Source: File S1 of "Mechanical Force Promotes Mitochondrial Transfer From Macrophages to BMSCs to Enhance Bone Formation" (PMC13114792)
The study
The authors culture mouse RAW264.7 macrophages together with mouse bone marrow mesenchymal stem cells (BMSCs), and study mitochondria, mechanical stretch and bone formation in these cells and in mice.

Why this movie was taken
It is part of the basic description of the direct co-culture; no stretch or drug is mentioned for it. Before mixing, RAW264.7 mitochondria were labelled with MitoTracker Deep Red (shown as magenta) and BMSC mitochondria with MitoTracker Green (green); overlap of the two looks white. Nuclei are stained with Hoechst (blue). RAW264.7 cells are the smaller cell type. The matching figure describes one BMSC and two RAW264.7 cells in the field. Live super-resolution structured illumination (HIS-SIM), 100x objective, after 3 h of co-culture. Single panel, 30 frames covering a continuous 10 min recording, played accelerated; the frame interval is not stated (about 20 s if evenly spaced). No clock is printed. Scale bar 10 µm.

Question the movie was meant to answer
Where are the mitochondria carrying each label relative to the two cell types, and how do their positions and contacts change, if at all, over the recording?

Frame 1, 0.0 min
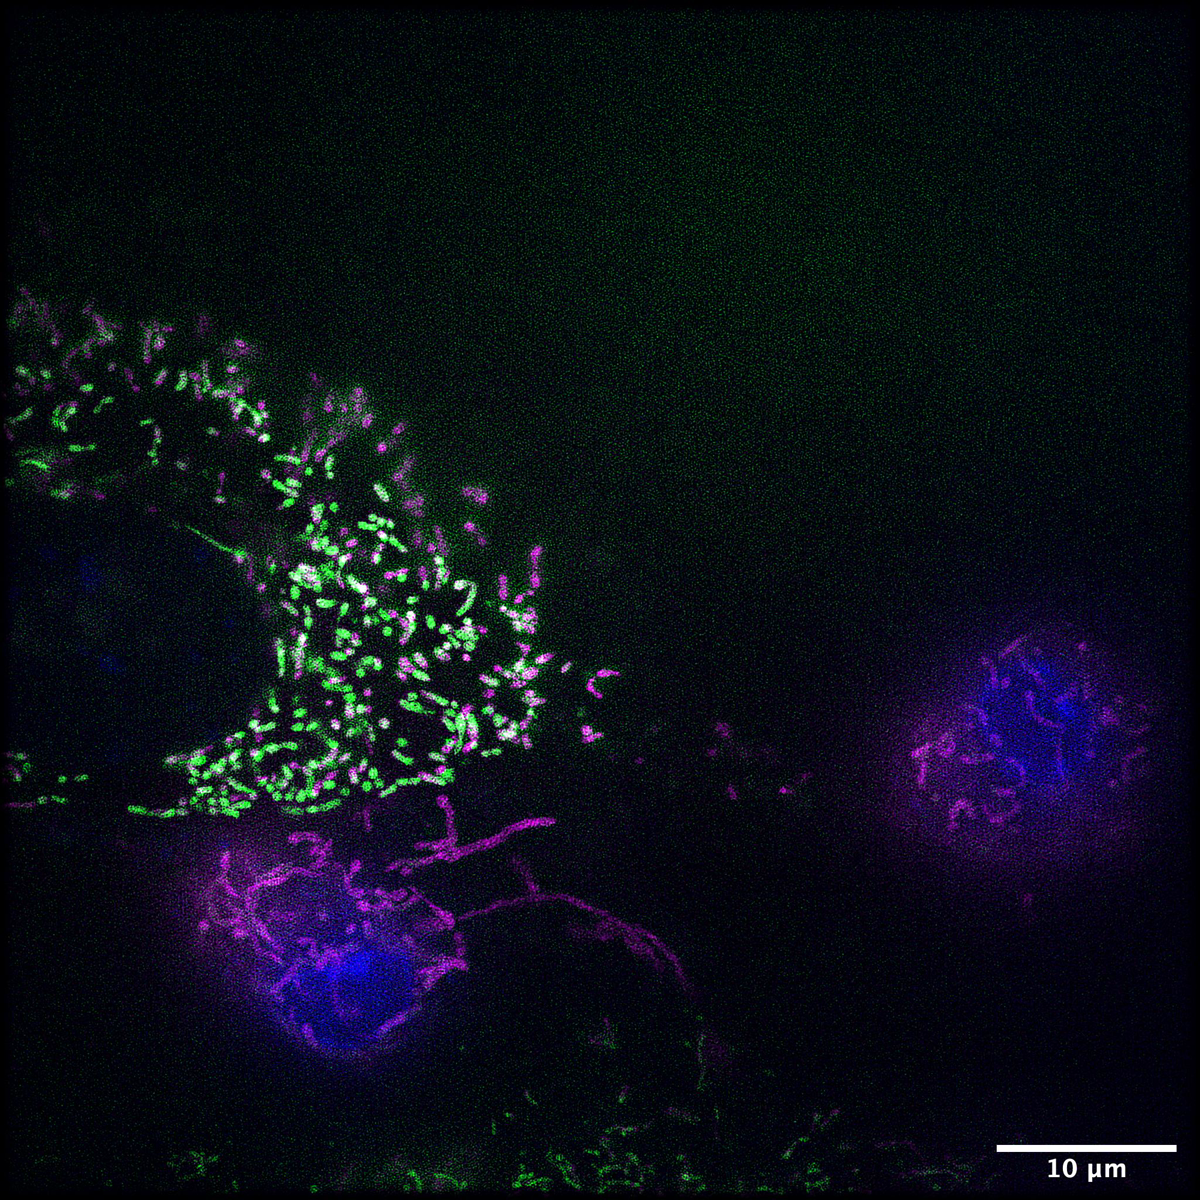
Two cell types share this dish: a large, spread BMSC, which can become a bone-forming osteoblast, and smaller RAW264.7 macrophages. In each, mitochondria normally travel along the cytoskeleton, fuse and divide. In other co-cultures with these same two dyes, macrophages were reported to pass mitochondria to MSCs (PMC9896036). The pre-loaded dyes ask whether that happens here, and the recording should show how the organelles move.

After 3 h, the BMSC holds many short, separate rods and grains around its large, faintly stained nucleus. Most carry MitoTracker Green, many overlap with Deep Red, and Deep Red-only pieces lie mainly toward its outer margin. Both macrophages instead keep threadlike, Deep Red-labelled mitochondria around their nuclei, with no obvious Green. The nearer one lies against the BMSC, and long Deep Red tubules run beyond its perinuclear network, probably inside thin protrusions. A short inner branch of one ends about 0.5 µm from the BMSC's mitochondria; the other tubule curves away, toward Green-labelled mitochondria further below. Some of those carry faint Deep Red too, and they probably belong to another part of a BMSC or a second one. The other macrophage sits apart, with a few Deep Red fragments in the gap.

Deep Red in the BMSC fits earlier transfer, and double label could mean fusion, but leaked dye can restain resident mitochondria, as shown in other co-cultures (PMC13030966). Without a membrane marker, cell borders and true bridges remain inferred.

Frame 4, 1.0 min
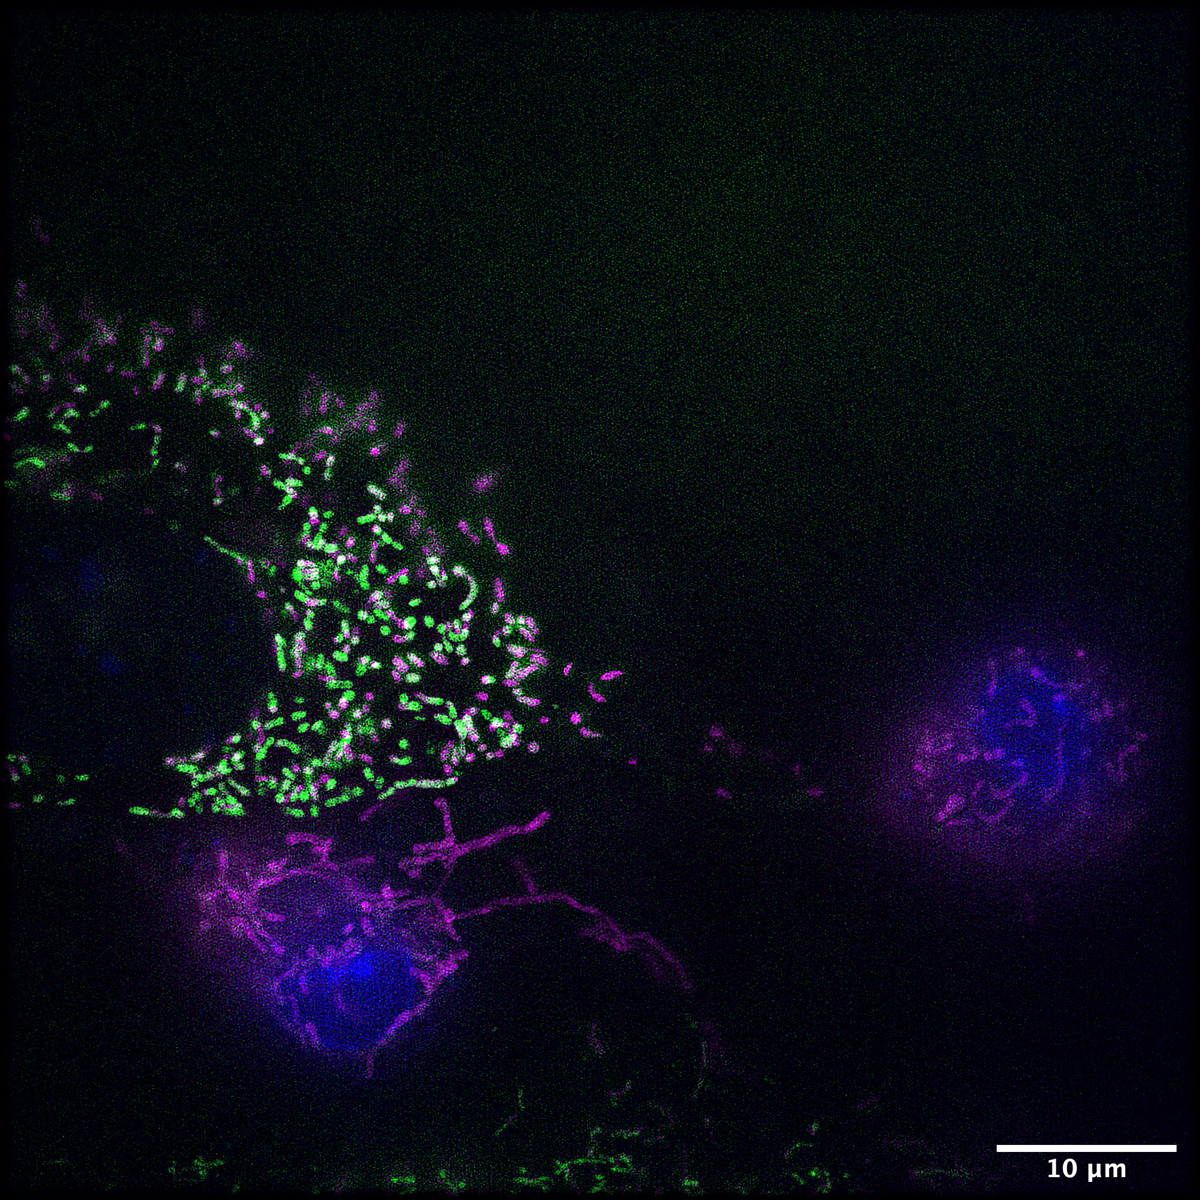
The mitochondria in both cell types are remodelling within a minute, but none is seen crossing between cells. In the BMSC most rods only jostle in place, while a Deep Red-rich rod at its outer margin moves steadily along the edge by roughly 2-3 µm and ends beside another such piece. That sustained direction suggests motor-driven or cytoskeleton-coupled movement inside the cell, though the cytoskeleton is unlabelled. Along the border facing the nearer macrophage, short Green-labelled pieces now form a more continuous thread, by alignment or perhaps fusion.

The nearer macrophage keeps its long tubules extended; the inner branch stays about 0.5 µm from the BMSC's mitochondria, and the outer tip of the same tubule hardly advances. The base of that tubule rearranges, and a faint Deep Red strand now seems to join it to the perinuclear network, supporting its assignment to this macrophage. A small Deep Red piece between the two cells reorients and lengthens in view without entering the BMSC network. In the wider gap, one piece appears to move about 2 µm toward the far macrophage within the first 20 s. Neither macrophage gains obvious Green, and the BMSC's double label was already there when recording began.

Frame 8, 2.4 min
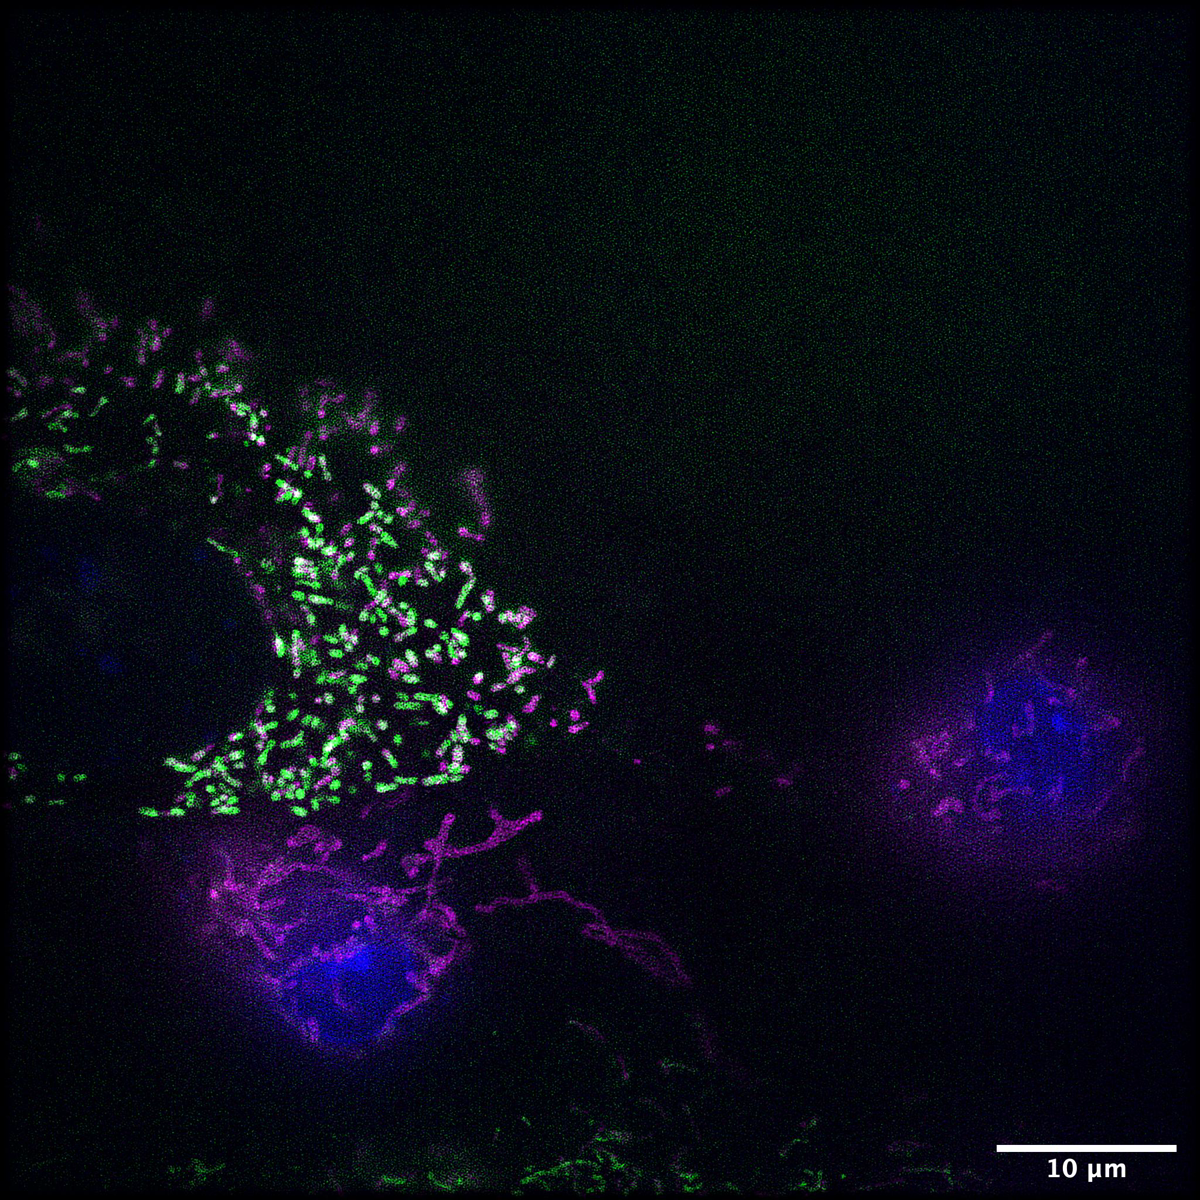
The nearer macrophage is actively reshaping its peripheral mitochondria and draws its closest one back, while the BMSC mostly shuffles its own in place. At about 1.4 min, the outer part of the tubule nearest the BMSC puts out a thin Deep Red side branch, roughly 2 µm long and pointing at the BMSC. It is largely gone by 1.7 min, leaving a shorter, thicker branch. Between 1.7 and 2.1 min the inner branch, which had stood about 0.5 µm from the BMSC's mitochondria, shortens by about 0.8 µm. Such quick extension and withdrawal suggests motor pulling on a mitochondrial membrane, probably along microtubules, as in mitochondrial dynamic tubulation (PMC7478960). Neither branch visibly joins the BMSC's mitochondria. A crossing tubule now runs more clearly back to the perinuclear network, while the other long tubule has separated from that network at its base, through fission or by leaving focus.

In the BMSC, the border thread noted earlier bends into an L by 1.7 min and then begins to split, its upright arm still whole, so temporary alignment now looks likelier than lasting fusion. In the gap, the piece nearest the far macrophage moves nearly 2 µm toward the BMSC. The macrophages still show no obvious Green, and no mitochondrion visibly changes cell.

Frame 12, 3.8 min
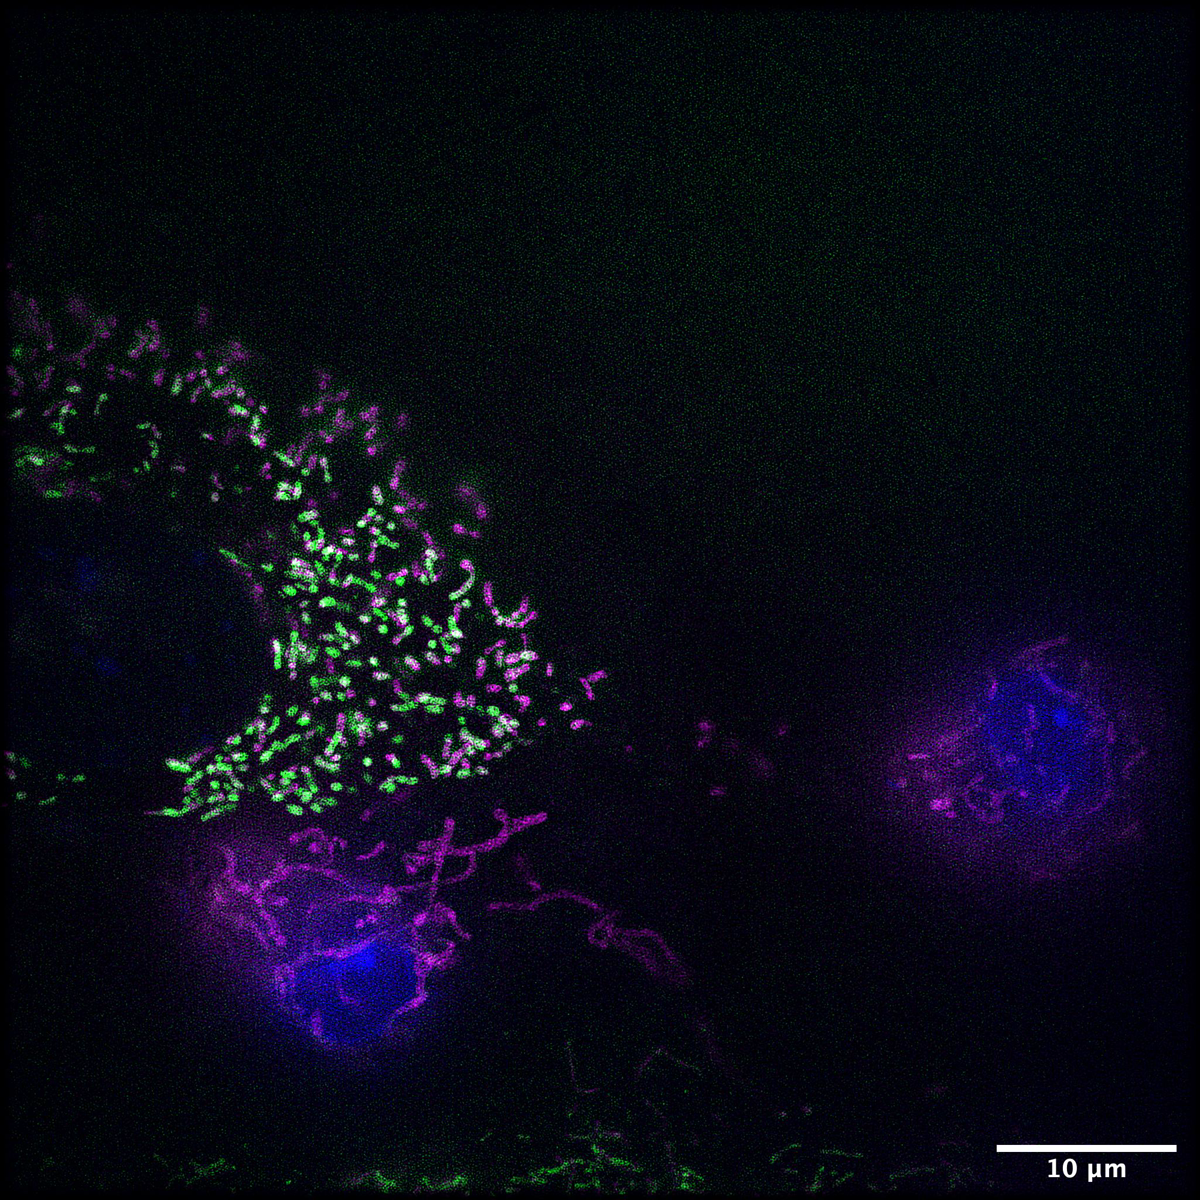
The nearer macrophage extends a new mitochondrial tubule from its perinuclear network toward its own outlying tubules. A thin Deep Red strand, faint at 2.4 min, reaches about 5 µm from a perinuclear junction by 2.8 min. It gains only about 1 µm by 3.1 min, hooks at its end by 3.4 min, and by 3.8 min has curved up to meet the tubule nearest the BMSC. A fast start followed by slowing suits a motor pulling membrane along a microtubule, and the meeting could become fusion, though overlap at different depths would look the same. The other long tubule coils into a small ring but keeps its reach. The inner branch keeps shrinking and now ends about 2.5 µm from the BMSC's mitochondria, so this network is reconnecting within the macrophage rather than advancing on the BMSC.

In the BMSC, a Deep Red-rich cluster near the outer margin opens into curved rods, while the rest of the chain along the macrophage-facing border disperses. In the gap, pieces near the BMSC barely shift, but the one nearest the far macrophage appears to drift another 1-1.5 µm toward the BMSC. No mitochondrion visibly changes cell.

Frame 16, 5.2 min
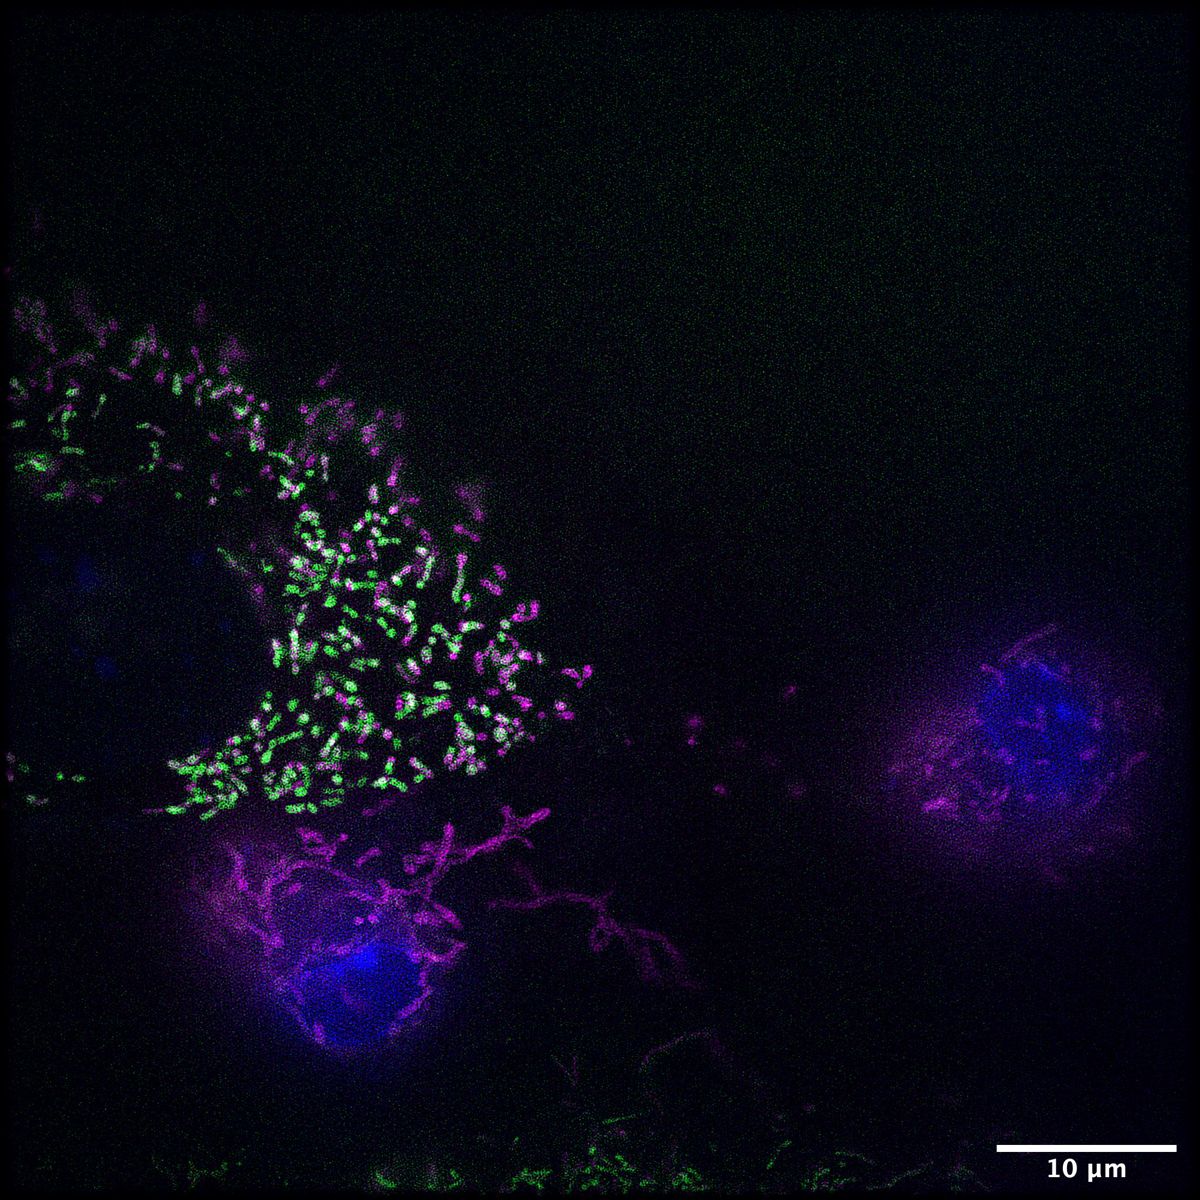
The nearer macrophage lines up its new perinuclear strand with the tubule nearest the BMSC. The strand that had curved up to meet that tubule by 3.8 min loses its bow over the next two frames, and by 4.8 min the two form one nearly straight Deep Red line, roughly 9-10 µm long. Straightening as a unit suggests a joined, tensioned tubule, but by 5.2 min a slender end curls off just behind the outer tip, so the strand may only have slid along its neighbour. The other long tubule keeps its small ring, while the loop beyond it opens into branches.

From the lower cell region, a thin mitochondrion carrying both labels straightens upward, and by 5.2 min its end meets, in projection, a faint Deep Red strand that has lain beyond this macrophage's long tubule since the start. That is the closest approach to the lower region so far, though depth is unknown.

In the BMSC, a hooked rod near the outer margin straightens, and the neighbouring U-shaped, Deep Red-rich group separates into pieces. One gap piece moves about 2.4 µm sideways, and the one nearest the far macrophage turns back toward it by a similar distance. The macrophages still lack obvious Green, and no mitochondrion visibly changes cell.

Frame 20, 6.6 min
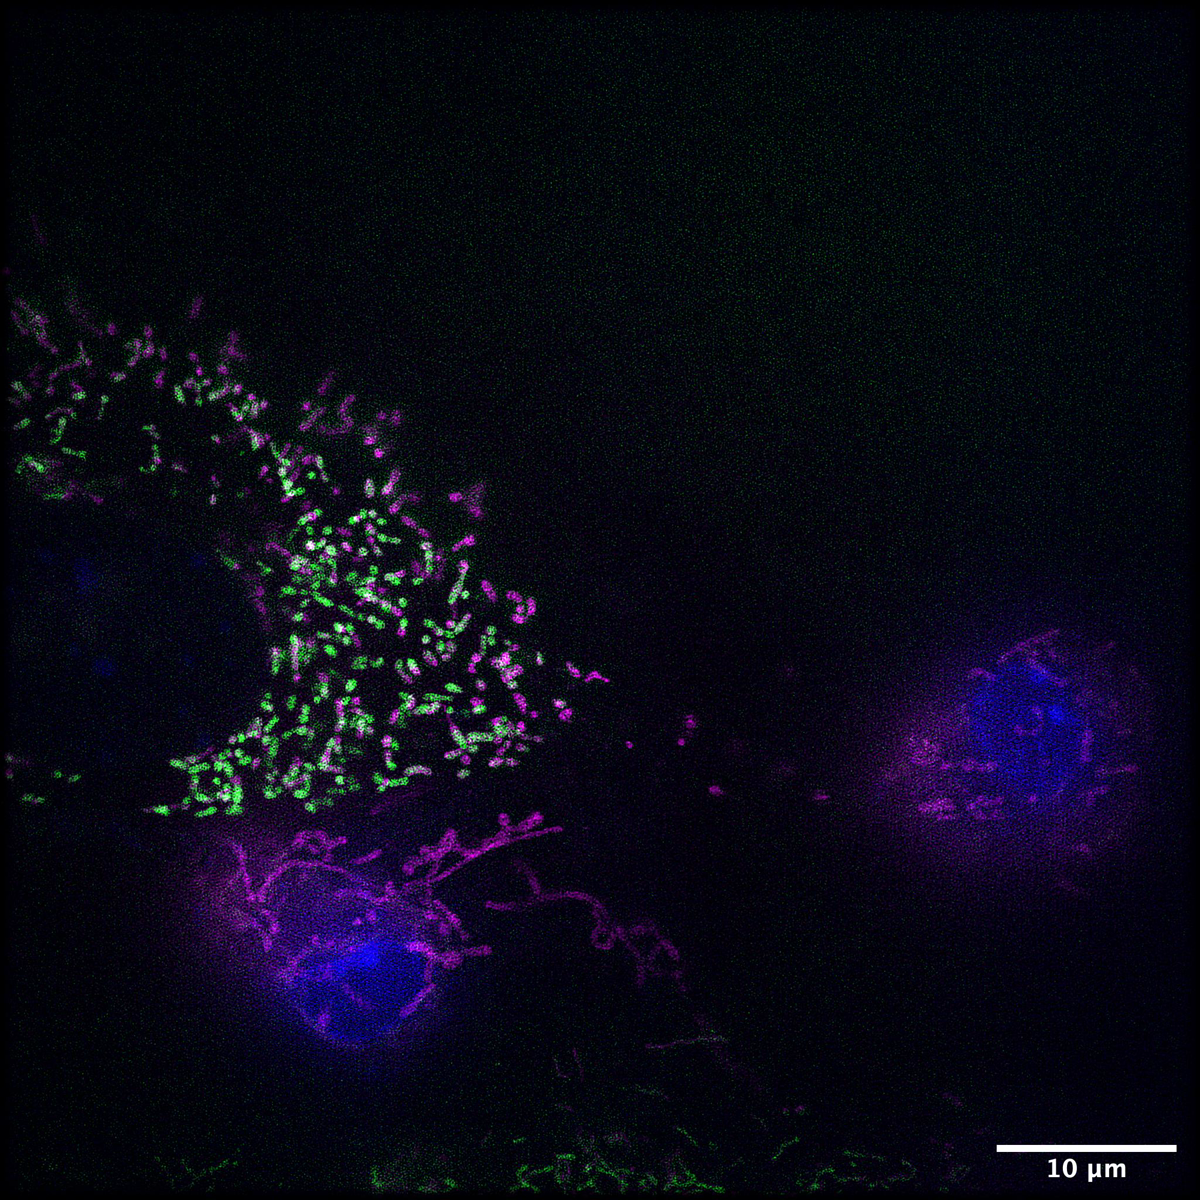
The nearer macrophage peels a thin, straight Deep Red tubule away from the one it had seemed to fuse with. At 5.5 min the slender end still curls away just behind the outer tip of the tubule nearest the BMSC. By 5.9 min it has swung back straight, and by 6.2 min it reaches about 1 µm past that tip, where it stalls, while the thicker tubule barely moves. This suits motor-driven extension along a microtubule, and it runs roughly alongside the BMSC border, staying more than 4 µm from the BMSC's mitochondria. The two tubules now lie side by side, so the earlier single line looks like close apposition rather than lasting fusion. A second perinuclear branch extends about 1.5 µm outward, and the outer part of the other long tubule curls into a second ring beyond the first. The double-labelled mitochondrion of the lower region keeps its end across the faint Deep Red strand there, with no visible spread of Green along that strand.

In the BMSC, a Deep Red-rich piece at the outermost margin parts from its neighbour and stretches about 1 µm into the gap, without visibly contacting the pieces there. No mitochondrion visibly changes cell, and the macrophages show no obvious Green.

